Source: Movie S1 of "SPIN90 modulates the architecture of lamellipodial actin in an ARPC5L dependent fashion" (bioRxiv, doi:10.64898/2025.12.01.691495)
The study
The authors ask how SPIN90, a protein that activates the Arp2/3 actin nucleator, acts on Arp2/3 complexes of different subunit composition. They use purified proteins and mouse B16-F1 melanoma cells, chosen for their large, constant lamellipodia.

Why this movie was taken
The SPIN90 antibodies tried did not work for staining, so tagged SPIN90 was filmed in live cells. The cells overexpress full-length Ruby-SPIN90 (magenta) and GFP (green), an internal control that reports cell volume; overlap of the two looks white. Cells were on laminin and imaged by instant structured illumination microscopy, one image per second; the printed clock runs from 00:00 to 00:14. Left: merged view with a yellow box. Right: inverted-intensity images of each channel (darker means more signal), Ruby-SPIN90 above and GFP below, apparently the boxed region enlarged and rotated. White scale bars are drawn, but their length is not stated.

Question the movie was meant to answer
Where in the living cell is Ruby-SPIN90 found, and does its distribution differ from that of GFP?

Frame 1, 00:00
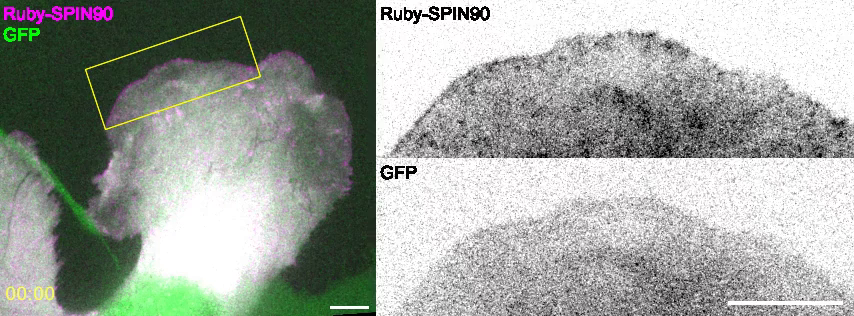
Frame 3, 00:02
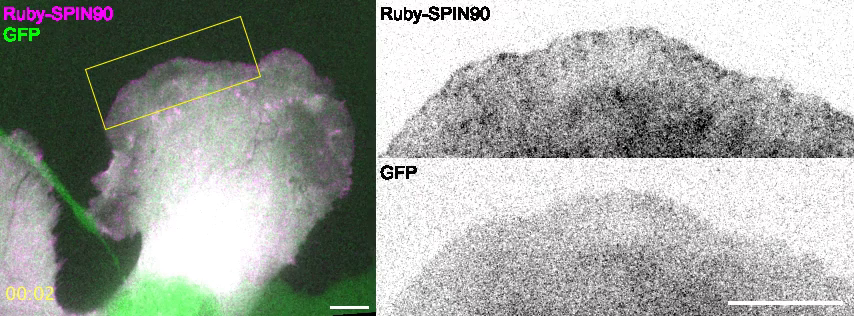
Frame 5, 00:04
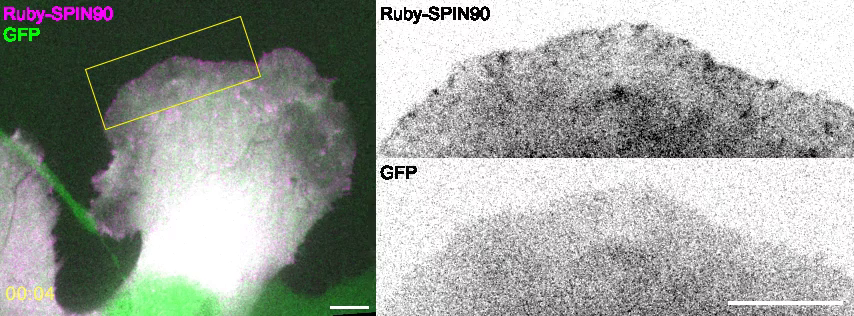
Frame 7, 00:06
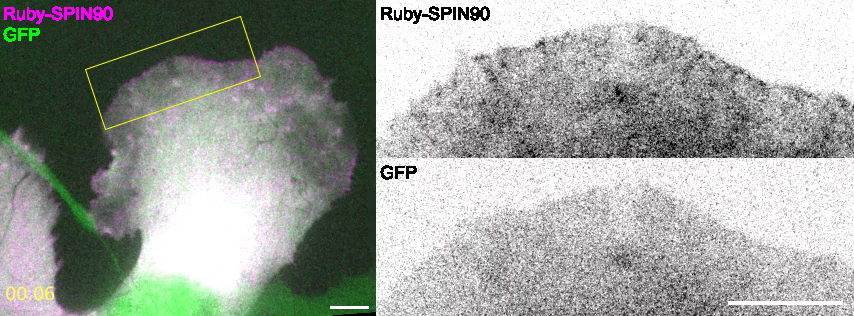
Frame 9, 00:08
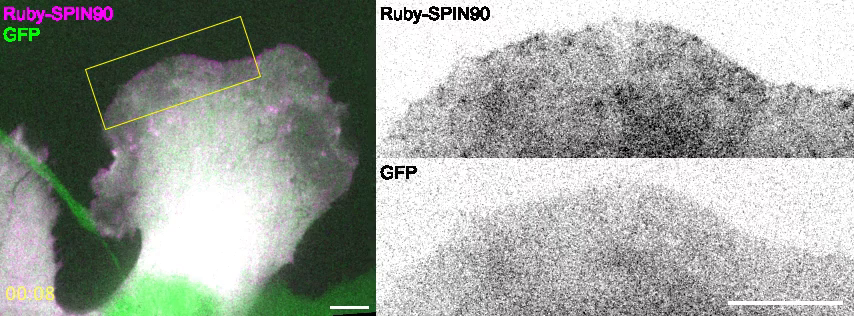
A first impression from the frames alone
Edge advance and SPIN90 rim strength come apart. Frames: the crest begins with a clear SPIN90 rim, loses nearly all its excess by 00:06-00:08, then advances faster while regaining only some. The shoulder's outer flank also advances late with little rim, whereas the opposite slope advances with a strong one. Inference: rim SPIN90 is not required second by second for protrusion; it might prime filaments before later advance, mark slower or more tensioned membrane, or be diluted when new membrane and network form quickly. A delayed relation, with SPIN90 high before advance, would be the most interesting possibility.

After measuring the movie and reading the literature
SPIN90 rim and edge speed are loosely linked
One part of this cell's edge lost its SPIN90 rim, slowed, and then sped up again with a weaker rim, but along the whole boxed edge a brighter rim modestly goes with faster advance, and other cells are too few and too mixed to give a rule.

The first reader saw the crest of a B16 lamellipodium lose its SPIN90 rim and then advance faster, and inferred that rim strength and advance come apart. Whether SPIN90 is required cannot be tested here: there is no loss-of-function and endogenous protein remains. I measured rim and speed each second.

The crest event (one event, one cell) is real in part. Its rim fell from 73 to 48 grey levels by 6-8 s and its enrichment over GFP from 1.56 to 1.07; at 9-11 s it advanced at 95 nm/s with a raw rim of 53. The rim trough and late fast phase survive other edge definitions. Bleaching is excluded as the cause: red signal elsewhere is flat, and the opposite slope's rim rose meanwhile.

Two facts change the reading. The crest slowed from 71 to about 15 nm/s while the rim was fading, and by 12-14 s speed and GFP-normalised enrichment were both back (92 nm/s; 1.55), though the raw rim was not. A pale wedge dim in both channels also crosses the crest. And over the whole boxed edge rim and speed go together: r = 0.37, 0.42 once fixed positions are removed (interval 0.28-0.54), while GFP goes slightly the other way.

The coupling is not general. Position-removed coupling is clear in 2 of 4 cells (this box and Movie S3), absent in both N-terminal cells, and not clear in the right lobe of this same cell; Movie S4's raw correlation vanishes without its notch. No cell shows a clear negative relation. The appealing alternative, SPIN90 rising before advance, is seen on one slope, but the lag in the box differs between two pipelines, and in S3 and S4 the rim follows speed.

Best account for the boxed edge (inferred, about 60%): loose positive coupling, with the crest as one slow-down and restart, plus thickness change and noise. True independence remains possible (20%), and across cells the question is open.

The paper plots rim enrichment at one time, mean protrusion rate with less or more SPIN90, and ArpC5L recruitment, never local rim against local speed. The nearest opened paper, PMC5923236, did such velocity correlations for Arp3 and VASP and found that a diffuse dye goes negative because fast edges thin. What is left as new is small: the same kind of measurement for SPIN90. A possible contrast between full-length (2 cells) and N-terminal SPIN90 (2 cells) would need many cells over minutes.

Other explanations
1. Independence: rim SPIN90 has no steady relation to local speed. For: late crest and outer shoulder; no within-position coupling in 3 of 5 edge stretches (right lobe, S2, S4). Against: clear positive coupling in the box and in S3; the paper's knockout slows and overexpression speeds mean protrusion. 20% for the boxed edge; undecided for cells in general.

2. SPIN90 primes later advance. For: slope rim peaks at 4-5 s, speed at 9-11 s; r stays 0.36-0.38 for leads of 1-3 s; in one of two pipelines 314 of 500 bootstrap peaks are leads of 2-4 s. Against: in the other pipeline 615 of 1000 peaks are at lag -2 to 0; S3 peaks with the rim lagging by 1 s, S4 by 2-4 s. Planted lags of -3, 0, +3 s came back as -2, 0, +3, so the method works, but the box does not fix a lag. 12%.

3. Thinning, tilt or defocus at the crest. For: pale wedge in both channels. Against: rim falls outside it and after GFP normalisation. 7% as whole cause; a contributor.

4. Bleaching or scaling: red flat elsewhere, slope rim rises meanwhile. 1%.

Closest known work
PMC5923236 (HACKS, Nat Commun 2018; passages opened) is nearest: time-lag correlation of edge velocity with actin, Arp3, VASP and a diffuse dye. VASP correlates more strongly than Arp2/3; Arp3 can rise about 50 s before onset in accelerating protrusions; the diffuse dye is negatively correlated because fast edges thin. Same: method and negative volume marker. Left as new: SPIN90 as the protein, in one boxed edge and one other cell.
PMC13015326 (bioRxiv 2026; passages opened): Arp2/3 density tracks actin-membrane interface stress; bears on the 'tensioned membrane' idea; not SPIN90.
PMC12618257, PMC10152144, PMC9168731 (search openings only): SPIN90/Dip1 nucleation or endocytosis. Searches for SPIN90 edge dynamics showed no such paper.

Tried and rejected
- My first draft counted positive raw r in all movies as agreement; position-removed and notch-free tests did not bear that out, and the claim is now limited to the boxed edge.
- ArpC5L as generally opposite to speed: S3 yes; S4 -0.19 overall but -0.09 (CI spans 0) without the notch.
- Strong negative r at rim lags of 6-8 s in the box: one early-to-late switch in which part moves; no strong negative r at lags of 5-6 s elsewhere.
- First segmentation of the S2 and S1 merged panels failed; S2 redone, S1 limited to the right lobe.
- Ruby/GFP panel offset of about 4 px corrected; edge-definition bias tested.
- Checks were script errors.

